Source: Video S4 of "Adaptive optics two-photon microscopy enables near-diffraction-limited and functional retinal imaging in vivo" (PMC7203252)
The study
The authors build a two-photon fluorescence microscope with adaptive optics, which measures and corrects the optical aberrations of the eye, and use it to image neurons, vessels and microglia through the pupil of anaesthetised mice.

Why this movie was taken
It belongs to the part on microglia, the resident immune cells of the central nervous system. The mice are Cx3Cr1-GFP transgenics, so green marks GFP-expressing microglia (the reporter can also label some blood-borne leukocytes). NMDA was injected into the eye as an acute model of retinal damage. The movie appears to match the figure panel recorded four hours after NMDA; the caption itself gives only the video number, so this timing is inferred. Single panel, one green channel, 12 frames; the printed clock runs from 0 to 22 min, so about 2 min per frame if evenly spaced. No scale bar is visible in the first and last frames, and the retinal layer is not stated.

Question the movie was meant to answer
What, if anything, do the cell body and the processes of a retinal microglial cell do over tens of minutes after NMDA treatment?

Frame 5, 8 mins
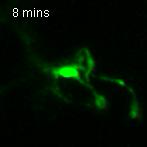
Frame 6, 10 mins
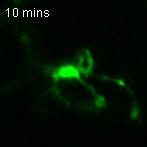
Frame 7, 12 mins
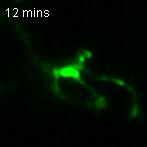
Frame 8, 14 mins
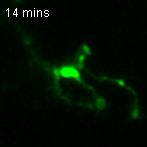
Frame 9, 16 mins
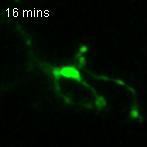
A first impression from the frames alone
A ring-shaped arm turns into a single extended arm with a bulbous tip within a few minutes. Seen: an open ring or U at 10 min becomes one hooked arm at 12, straightens and reaches away from the soma at 14, and ends in a compact bulb at 16. The notes record that total signal held through the collapse and the reach. Inference: the cell recycles cytoplasm from a wide sheet or loop into a directed probe, instead of withdrawing one structure and growing another. Known: microglial processes usually extend and retract as branches, and bulbous tips are described during ATP-driven extension. A ring-to-probe conversion is not covered by the background. A tilting sheet seen edge-on could produce much of the same sequence.

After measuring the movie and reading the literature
Microglial ring gives way to a brief arm
In one event in one immune cell of a mouse retina treated with a damaging drug, a ring-shaped arm about 11 micrometres long lost sight of one side within two minutes, appeared for about six minutes as a single beaded arm with a round tip, and then mostly disappeared; whether it truly opened or merely turned edge-on cannot be told from flat images.

The limit comes first: this is one event in one cell, and the test that would settle it, a z-stack through the change, does not exist in the files. No other movie has a comparable cell (0 of 4), so neither repetition nor dependence on NMDA can be tested.

What is seen is sound. In 6 of 6 frames up to 10 min the arm encloses a dark lumen at a fixed place, and in 0 of 3 frames from 12 to 16 min. The ring is about 7-8 by 11 um. Between 10 and 12 min the outer limb drops from 101 to 44 while the inner limb rises from 94 to 138. In that step both lie just outside the static patches, though within the extremes of all steps; by 16 min the outer limb is at 0.11 of its 10 min value, below every static patch. The tip brightens to a bulb at 16 min, and the arm shortens to 5.0 um at 18 and 4.1 um at 22 min.

What it means is less sure. The first reader proposed that cytoplasm is recycled into a directed probe. Total arm signal is 0.81 of its 10 min value at 12 min, when neighbours also dim, but 0.68 at 16 and 0.38 at 18, so it is not held throughout. The tip advances about 2 um, ending 1.5 um beyond the ring's greatest extent, and is withdrawn within 4 min. That is a small reach, larger than I first reported.

Two readings remain. A cup-like protrusion may open, fold along one limb and retract (50%). Or a ring or sheet may turn edge-on (35%): axial blur is 8.81 um, and a simple model of such a turn keeps 82% of the signal and brightens the line, close to what is seen at 12 min. A small pit also returns at 18-20 min. Against a rigid turn, the arm becomes longer than the ring was. Phagocytosis is untested: there is no target label.

The nearest paper opened describes claw-like cups in activated CX3CR1-GFP microglia lasting about 8.5 min before full retraction; zebrafish microglia abort about 40% of cups. What may be new is only the bulb-tipped intermediate.

The source paper shows this arm in Fig. 3e at 0, 4, 14 and 20 min as a mobile process, without the transition frames. Fig. S10 could not be displayed; its legend describes static morphology.

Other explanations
1. Ring or sheet turning edge-on or leaving focus (35%, raised after the model). For: axial FWHM 8.81 um; modelled 90-degree turn keeps 82% of signal and doubles peak brightness, while 81% and a 1.5-fold inner-limb rise were seen; small pit returns at 18-20 min. Against: a rigid turn about the arm axis does not lengthen it, yet extent rises from 7.3 to 9.1 um; tip condenses into a bulb. A turn combined with bending or a tilted start is not excluded.
2. Ring withdrawn and a separate arm grown (10%). For: 2 min sampling. Against: arm base lies on the inner limb, already bright at 12 min.
3. Focus, motion or display artefact alone (5%). For: static structures dim by 17-28% at 12 min, soma saturated, compression, and single-step limb changes within the extremes of all static patches. Against: limbs change in opposite directions; outer limb ends at 0.11, below every static patch (minimum 0.43).

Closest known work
Nearest: PMC7250868 (opened): two-photon time-lapse of CX3CR1-GFP microglia in spinal cord slices; claw-like cups from soma or processes, 15 per 30 min in activated cells, mean 8.5 min, one forming and retracting in about 4 min; club-like endings form and dissolve. Same: reporter, timescale, general shape, withdrawal. Differs: slice and axotomy; no one-sided opening into a bulbed arm in the passages read (its movies were not seen).
PMC9674339 (opened): zebrafish microglia; about 40% of cups abort. Differs: species, labelled targets.
PMC4881984 (opened): 4 h NMDA in hippocampal slices; more phagocytic microglia. Differs: static counts.
PMC10820749 (opened): zebrafish retina, cup-like enclosure of dying cells by Muller glia.
PMC4568951 (abstract only): live-imaged retinal microglia engulf rods.
Left as possibly new: the bulb-tipped intermediate, once, without z.

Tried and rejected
Rejected as full explanations: drift (0.7 px or less), uniform dimming, a noise-made hole. Not rejected: rotation; the forward model came out in its favour for signal and against it for arm length. Corrected: my earlier 0.7 um net reach was from hand-picked points; edge extents give 1.5 um. The lower-left loop also encloses a variable pit of 5-18 levels, mostly with a rim near background, so it was not counted as a second ring. S5 as a repeat: wrong cells and timescale. Targeted searches gave no direct match; absence from ten searches is weak evidence.

